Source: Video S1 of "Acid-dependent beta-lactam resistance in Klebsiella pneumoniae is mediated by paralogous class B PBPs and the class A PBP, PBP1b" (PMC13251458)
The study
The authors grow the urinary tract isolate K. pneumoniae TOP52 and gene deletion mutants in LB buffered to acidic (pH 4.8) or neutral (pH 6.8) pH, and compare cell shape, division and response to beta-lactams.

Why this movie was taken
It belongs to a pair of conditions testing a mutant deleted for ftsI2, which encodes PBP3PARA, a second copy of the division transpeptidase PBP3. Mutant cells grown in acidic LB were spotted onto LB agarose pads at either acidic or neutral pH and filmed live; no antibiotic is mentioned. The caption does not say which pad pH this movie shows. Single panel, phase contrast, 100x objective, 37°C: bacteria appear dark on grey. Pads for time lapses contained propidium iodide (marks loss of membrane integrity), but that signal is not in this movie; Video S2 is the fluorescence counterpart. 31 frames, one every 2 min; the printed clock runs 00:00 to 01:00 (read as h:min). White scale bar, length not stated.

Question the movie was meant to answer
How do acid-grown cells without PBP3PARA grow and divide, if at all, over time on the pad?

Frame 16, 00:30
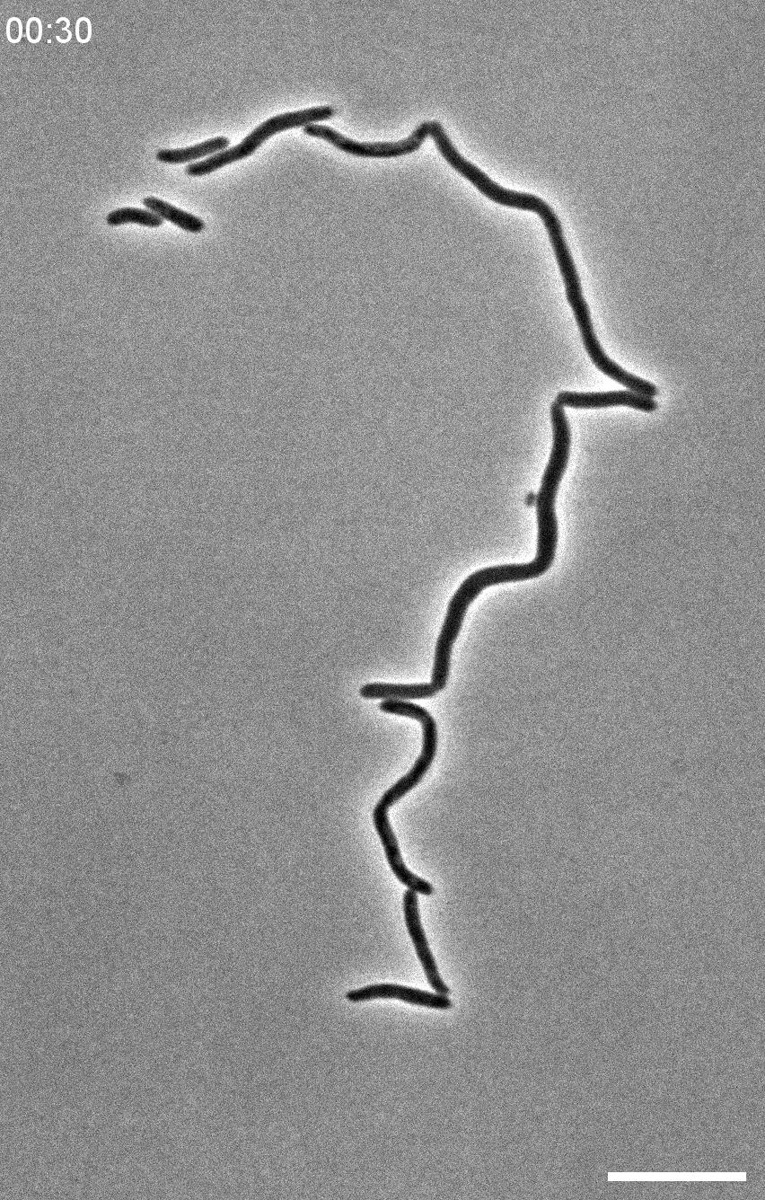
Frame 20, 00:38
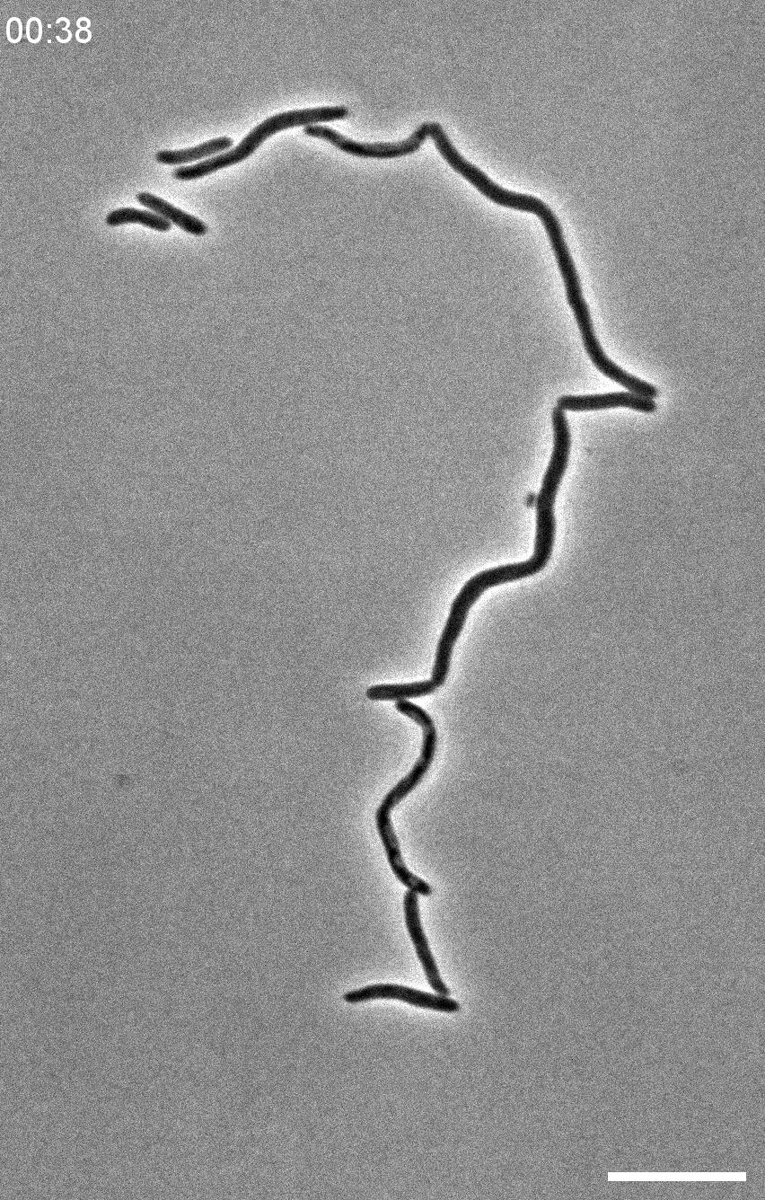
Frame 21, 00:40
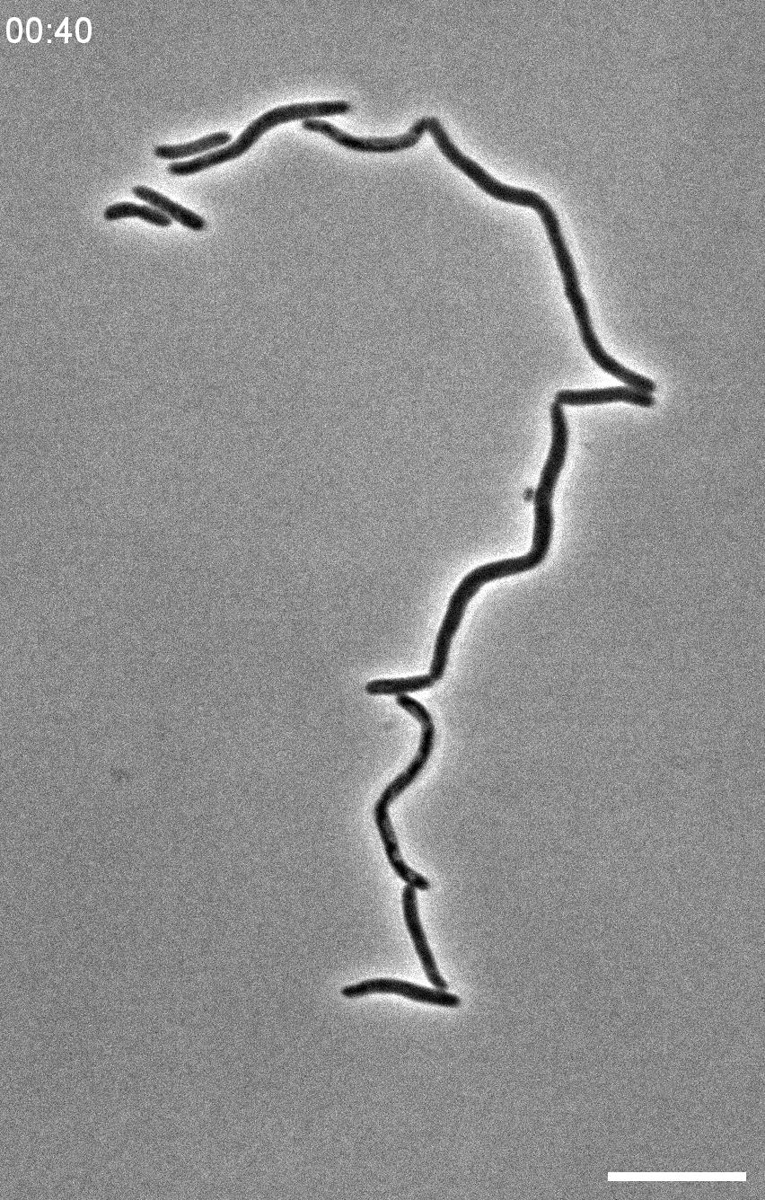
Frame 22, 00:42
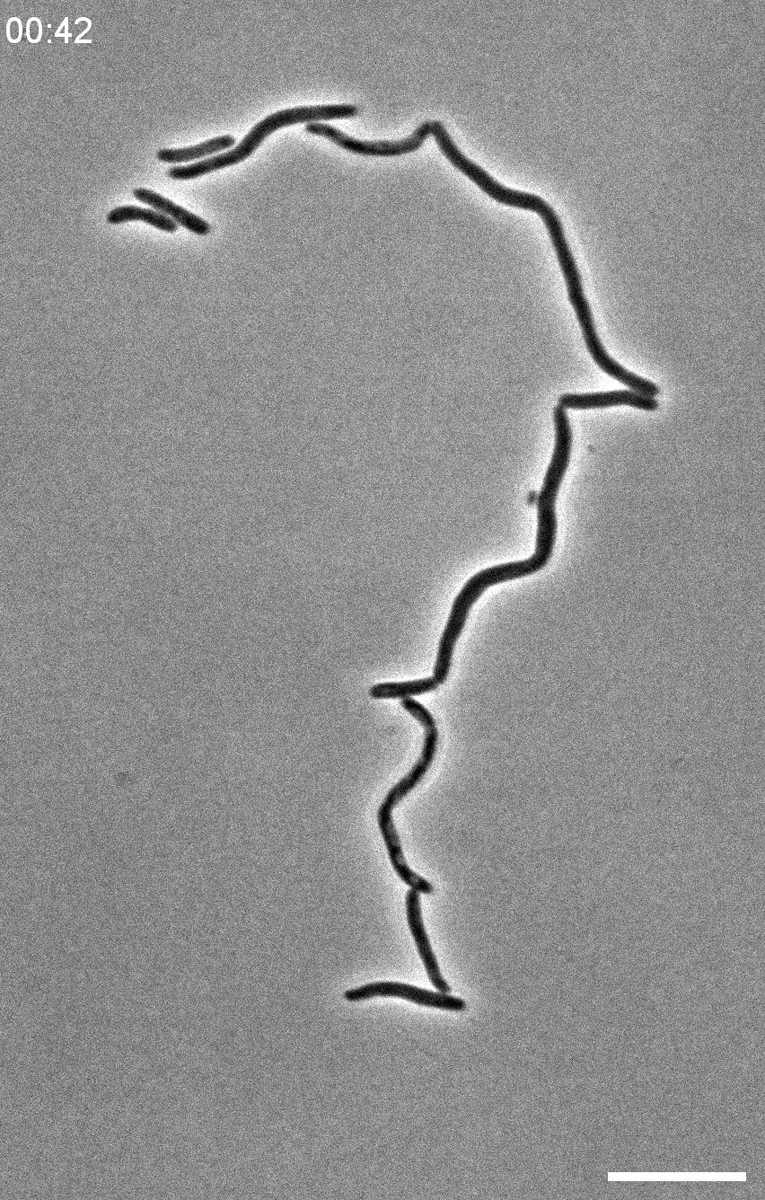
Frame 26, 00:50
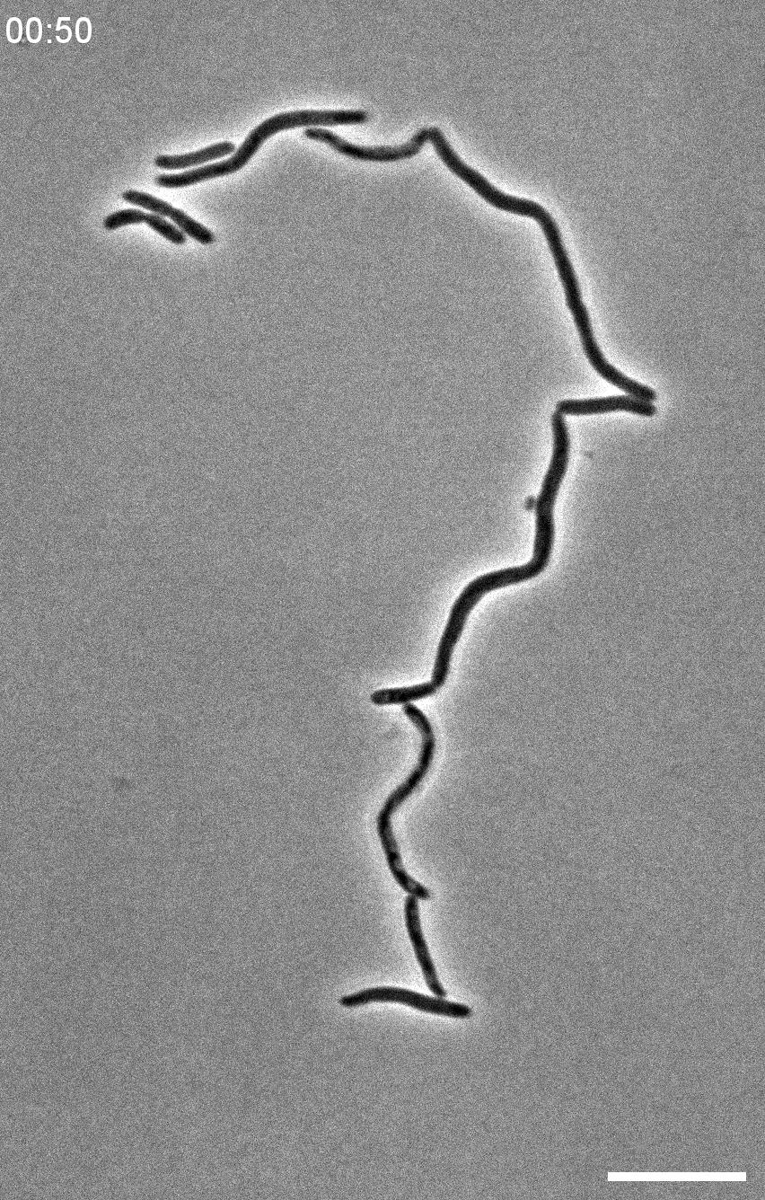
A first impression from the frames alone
Envelope failure starts at a pair of facing poles and appears cell by cell along the chain. The frames show both facing tips at the lower hairpin drawing back from about 00:32. The lower filament then thins and becomes gapped, and the short unit beyond it is gapped by 00:52. My notes on the companion dye film (not shown here) put the first strong propidium iodide at those two facing tips at 00:30. Dye later enters the short unit from the pole touching the failed filament. The lowest cell touches that unit and keeps growing. Random individual death would not readily give paired poles followed by the next neighbour. Inference: poles built by one faulty septum may be weak on both sides, sister cells may inherit the same damage, or some cytoplasmic or periplasmic connection may remain across incompletely sealed junctions. Without PBP3PARA in acid, the pole is where septal wall defects would be expected.

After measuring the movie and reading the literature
Two facing bacterial tips leak together
In the single filmed chain of acid-grown Klebsiella lacking a second division enzyme, two neighbouring filaments that had stopped growing let in a death-marking dye most strongly from the tips where they faced each other, and the next cell in the chain filled about 20 minutes later; why this happened was not tested.

What cannot be tested comes first. There is one acid-pad chain, no wild-type or complemented acid film, and dye only every 10 min. Cause and order are therefore open.

What is seen is one striking event. At 0 min two filaments meet in a pinched V; by 6-10 min they are separate tips sliding past each other, very probably sister poles, although the septum was not seen forming. From about 30-32 min both tips draw back. The lower filament shortens from about 263 to 228 px, thins from 13.5 to 11 px and becomes patchy; the short unit below turns patchy at 52 min, while the lowest cell doubles in length. In the dye film at 30 min, before saturation, dye falls away from both facing tips: 42 to about 9 in the upper filament, 50 to 17 in the lower. A spot outside both bodies is consistent with released nucleic acid. This is 1 of 8 junctions in the chain.

Several measurements go against the first reader's wording. The lower filament and short unit brighten faintly by 20 min, and the lower one then has no polar bias, so only the strong entry starts at the poles. A non-adjacent unit leaks first and evenly. The next junction does not fail as a pair. Entry into the short unit from its touching pole is confounded by glow. Three contiguous failures have an 8-20% chance by counting, so spread along the chain is not established. Junctions hold dye back: at 40 min the short unit is about 12-fold dimmer than its filled neighbour, which makes shared cytoplasm unlikely.

Arrest precedes strong dye in 3 of 3 strongly filled units. Strong dye enters 3 of 5 units with measured arrest and 0 of 2 clearly growing ones. Two arrested units never fill, so arrest alone is not enough.

I favour a shared weakness or injury at one junction between arrested filaments (45%). One pole bursting and harming its partner (25%) and independent failures (25%) remain. A role for missing PBP3PARA is inference: the same mutant on a neutral pad divides and shows no failure, but pH differs too.

The paper's text and captions report elongation without division and do not discuss these cells in passages found; Fig. S5 could not be displayed. The nearest result is E. coli without PBP1b, whose septa rupture under osmotic shock. What is left as new is one mirror-image failure of separated poles, worth repeating in many chains.

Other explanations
1. One pole bursts first and its spill, suction or tearing of a residual link injures the facing pole (about 25%). For: the outside dye-positive spot at 30 min; L is fully filled at 40 min while U is still graded 69 to 177. Against: none decisive, because both gradients appear in the same 10 min sample and order cannot be resolved.

2. Independent failure of weakened, arrested cells that happen to be neighbours (about 25%). For: W leaks apart from the block; L and S leak faintly and evenly before the burst; three strong failures are contiguous by chance in 7/84 = 8% of draws from 9 units, or 4/20 = 20% from six arrested ones counting W. Against: the mirror gradients at U and L.

3. Dye or cytoplasm passing between cells through open junctions (about 5%). Against: at 40 min S is about 12-fold dimmer than L; B touching S stays at about 4; N touching U stays at about 7.

4. Light, dye or acid-pad stress. May drive the arrest; the neutral film used the same imaging without failure, but pH differs. Does not explain polar entry.

5. Optical glow. Cannot make the whole 30 min U gradient, but contributes near the tips and confounds S at 40-50 min.

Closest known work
Nearest: PMC13423804 (opened by keyword). E. coli lacking PBP1b ruptures at the division septum under osmotic shocks, with DNA release, scored in 100 cells by location; blocking division with SulA greatly reduces lysis. Same: a missing wall synthase of the divisome goes with failure at the division site. What is left as new: a PBP3 paralogue mutant on a steady acid pad, and both poles of one already separated pair failing together (1 pair).

PMC9519445 (opened by keyword): septal wedge thought to stabilise the E. coli division site; ftsL* mutants lacking it lyse at elevated temperature. No paired-pole timing in the passages seen.

PMC5736910 (opened by keyword): Salmonella PBP3SAL supports division only in acid. No polar lysis found.

PMC8372035 (opened by keyword): cephalexin filaments bulge and lyse; drug-treated, not sister poles.

PMC10333910 (opened, a check, abstract-level only): lysis probability rises with filamentation.

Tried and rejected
Threshold labelling merged touching cells, so centre-line tracing was used. Tracing of W throughout, and of N after about 44 min, jumped or shortened and is not relied on; the W dye values at 40 min are a tracing error. N's 40 min end value (37) samples U's tip. Stage drift and focus do not explain retraction: U and L tips move inward while B extends, and background stays at 133-136. Video S2 saturates from 40 min: 0 pixels above 250 outside the margins through 30 min, 1,844 at 40 and 11,426 at 60. The 3-5 px channel offset was measured but not corrected, so dye values are relative. Cytoplasmic continuity was rejected from the sharp dye boundaries. Neighbour spread as a rule was rejected: the count is compatible with chance.

